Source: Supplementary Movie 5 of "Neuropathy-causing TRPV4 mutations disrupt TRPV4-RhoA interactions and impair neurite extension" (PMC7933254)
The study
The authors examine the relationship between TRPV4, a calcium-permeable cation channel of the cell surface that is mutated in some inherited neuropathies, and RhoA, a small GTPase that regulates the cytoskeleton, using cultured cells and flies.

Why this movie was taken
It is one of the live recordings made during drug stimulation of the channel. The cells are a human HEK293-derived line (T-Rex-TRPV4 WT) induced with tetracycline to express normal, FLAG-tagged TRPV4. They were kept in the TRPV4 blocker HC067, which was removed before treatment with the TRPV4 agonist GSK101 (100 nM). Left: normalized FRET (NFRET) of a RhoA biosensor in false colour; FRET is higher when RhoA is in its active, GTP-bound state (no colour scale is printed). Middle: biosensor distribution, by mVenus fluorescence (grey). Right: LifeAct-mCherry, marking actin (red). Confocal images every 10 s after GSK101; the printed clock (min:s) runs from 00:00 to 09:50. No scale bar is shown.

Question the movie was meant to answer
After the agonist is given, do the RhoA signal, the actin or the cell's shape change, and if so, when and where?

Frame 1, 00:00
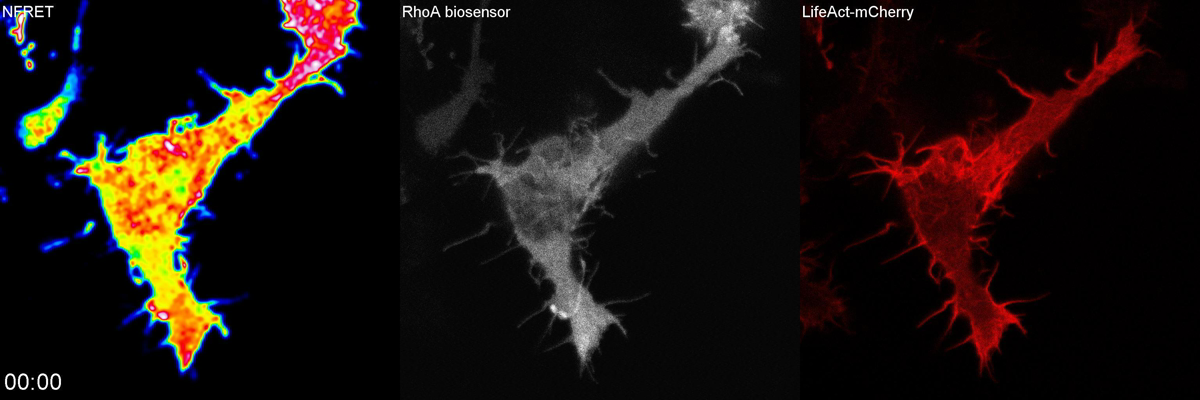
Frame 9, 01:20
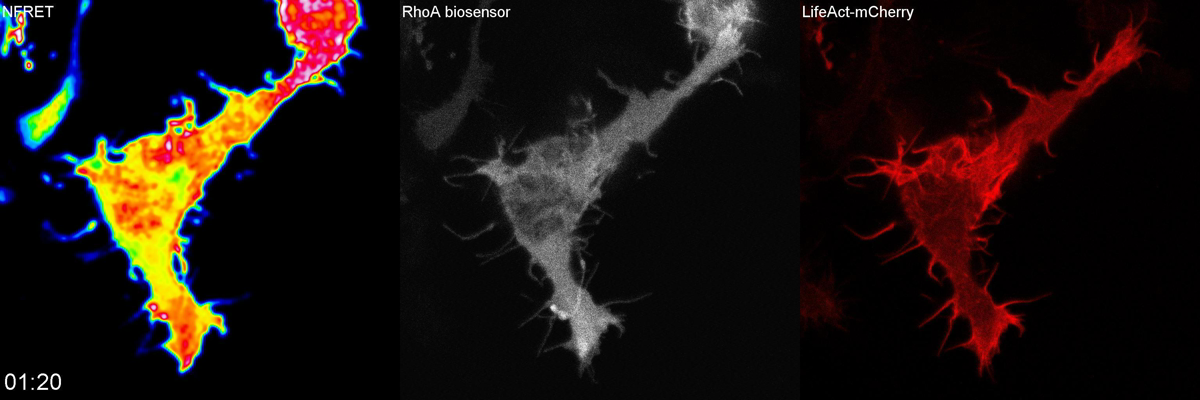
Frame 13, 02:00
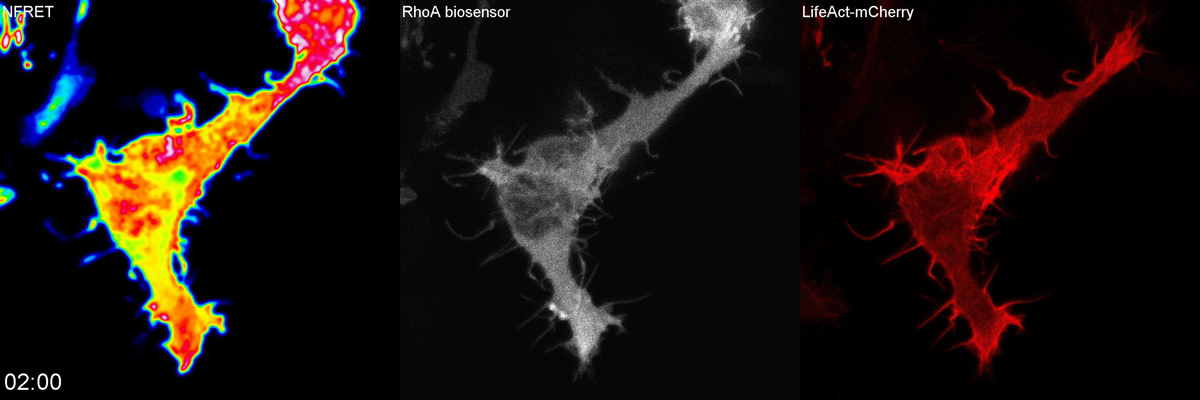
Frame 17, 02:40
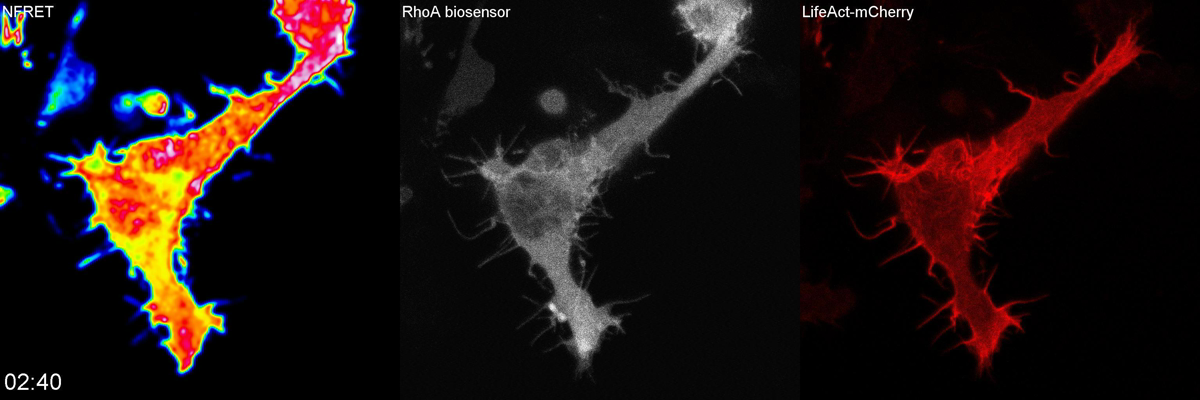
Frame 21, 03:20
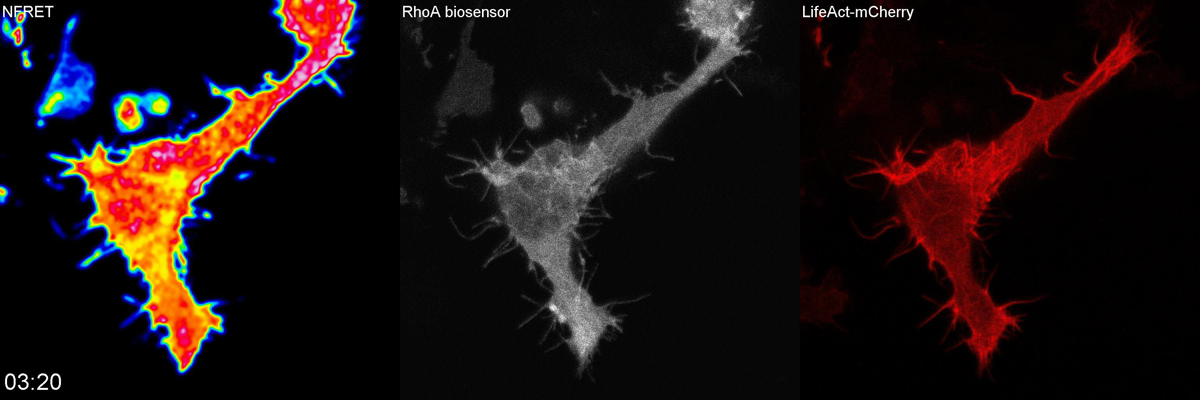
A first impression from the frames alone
Neighbour's RhoA signal runs nearly opposite in time to the main cell's. Frames: the neighbour's NFRET falls from intermediate to its lowest near 02:20-02:40, as the main cell climbs fastest. It then rises to its highest at 09:10-09:50, when the main cell is back at baseline. Its outline follows the same order: smooth sheet at low NFRET, then spiky and compact at high NFRET. Inference: one agonist exposure may give an early RhoA peak in one cell and spreading followed by a slow rise in another, perhaps because of channel number, calcium pattern or Rac/RhoA balance. Thinning, focus and low sensor level could also contribute.

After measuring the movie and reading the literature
Dim neighbour: distorted dip, then possible late response
In one faint cell the displayed RhoA signal falls and then rises while the brighter cell beside it does the reverse, but image thresholding inflates the changes in so faint a cell; the part left over, a late rise with more actin and spikes, looks like a slow response in that single cell whose cause is untested.

What cannot be tested comes first: the movies hold no raw donor or FRET channel, no dead sensor, no cells without agonist and no depth stack, and this is one cell in one movie.

The curves the first reader saw are in the display. The faint neighbour falls from 2.7 to 1.4 by 02:20 and climbs to 3.5, still rising at the end, while the main cell peaks at 04:00 and returns. A 3-4 minute lag fits the two curves as well as opposition does.

The neighbour's sensor is about a third as bright as the main cell's. The authors thresholded NFRET and blurred it, so faint areas read blue in all five movies, and the neighbour lies where displayed NFRET depends steeply on brightness. I simulated a cell of unchanging RhoA, thresholded and blurred, set on the first eight frames. It predicts a 24% dip where 44% is seen, and no late excess. Tuned to the whole time course it gives the full dip; fitted to other dim objects it gives none. The artefact share of the dip is therefore uncertain. Part of the dip remains in deep interior pixels of matched brightness.

Shape argues against the simplest biology. The lower lobe retracts, leaving fibres, while NFRET falls; the smooth sheet comes after, and the final spiky cell is not smaller than at the start.

The late rise is sturdier: it appears at matched brightness when other dim regions do not rise, with LifeAct about doubling and new spikes. Against a purely local event, a second LifeAct-positive object also shrinks in the same minutes and later brightens, though less, so focus drift or a shared contraction is not excluded.

Is it an ordinary late response? Only loosely. Four clear wild-type cells reach a quarter of their rise at 2.2-3.8 min and peak by 5.7; the neighbour does so at 4.3 and has not peaked by 9.8. One mutant cell was later. A small dip before the rise appears in 3 of 7 clear responders, and Fig. 5d shows a slight early dip in the wild-type mean, so dip-then-rise may be a mild regular feature that thresholding magnifies in faint cells. That last step is inference.

No other movie shows the full opposed sequence (0 of 4). The paper does not discuss the neighbour; Supplementary Fig. 5f keeps only a sliver of it. The nearest published result is the source's own averaged curve; a RhoA fall during protrusion is known for PDGF. What is left as new is one large, late case, unproven as RhoA activity. Faint cells in these movies should not be read as activity without raw channels.

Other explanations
1) Wholly artefact (about 25%): thickness, focus or donor level crossing the threshold at constant RhoA. For: r=0.93 with the brightness-predicted curve; tuned null makes the whole dip; a second LifeAct object shrinks and later brightens in step; main-cell actin sharpness also dips and recovers (3.3, 2.5, 3.1), as a focus drift would. Against: brightness alone predicts a change 3.6-fold too small; no null gives the late excess; jumps in main-cell brightness at frame 2 and 05:00 leave the neighbour's curve undisturbed.
2) Genuine two-phase response (about 20%): RhoA truly falls and then rises. For: about half of the dip is left over in the held-out null; the dip remains in deep interior pixels at matched brightness (3.55 to 2.17); a small dip precedes the rise in 3 of 7 clear responders, one a bright cell beyond the threshold zone, and Fig. 5d shows a slight early dip in the WT mean. Against: the lobe RETRACTS during the fall; n=1 at this size.
3) Time blur between panels: shown (NFRET noise correlation 0.84 at one frame, mVenus 0.04; matches a blur of about 1-1.5 frames), but too short to make minutes-long changes.

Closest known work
Nearest: PMC7933254 (source, opened): same cells and agonist; mean RhoA rise with a slight early dip and wide per-cell spread. What is left as new: one dim cell with a far larger dip and a rise still going at 09:50, out of step with its neighbour; unproven as RhoA.
- PMC4766498 (opened by passages): with the same RhoA2G sensor, PDGF protrusion comes with an immediate RhoA fall and Rac1/Cdc42 rise. Different stimulus.
- PMC11974816 (opened by passages): TRPV4 calcium influx raises RhoA in lamellipodia; 5 min of GSK1016790A nearly doubles the cortactin-positive edge. Agonist-linked spreading is known; no single-cell dip then rise in the passages read.
- PMC2603592 (opened by passages): RhoA falls by different amounts in migratory and stationary HeLa cells after EGF.
- PMC11548655 (opened by passages): ionomycin raises RhoA and ROCK sensor signals; no opposed responders in the passages read.
- PMC8418531 (opened by passages): low-signal regions give false FRET ratios; there mostly raised edge ratios, here lowered by thresholding.

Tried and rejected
- Bleaching: neighbour mVenus ends where it began.
- Pooled brightness curve as full explanation: right direction, 3.6-fold too small.
- Null from other dim objects: predicts no dip, so the artefact account depends on where it is fitted.
- Global NFRET drift: other dim interiors stay at 3.0-3.2 and then fall to 2.8, opposite to the neighbour's late rise.
- My earlier statement that the dip nearly vanishes in brighter pixels: withdrawn; deep interior pixels keep it.
- My earlier statement that onset in the paper's movies ranges from 2 to over 8 min: narrowed; wild-type 2.2-3.8 min in 4 clear cells, and the late case is one R269C cell.
- Focus as cause of the LifeAct rise: not excluded; a second LifeAct object brightens too, but less (24 to 34 versus 18 to 40).
- Movie 4 left lamella as an opposed cell: it is part of the responding cell and dims as it falls.

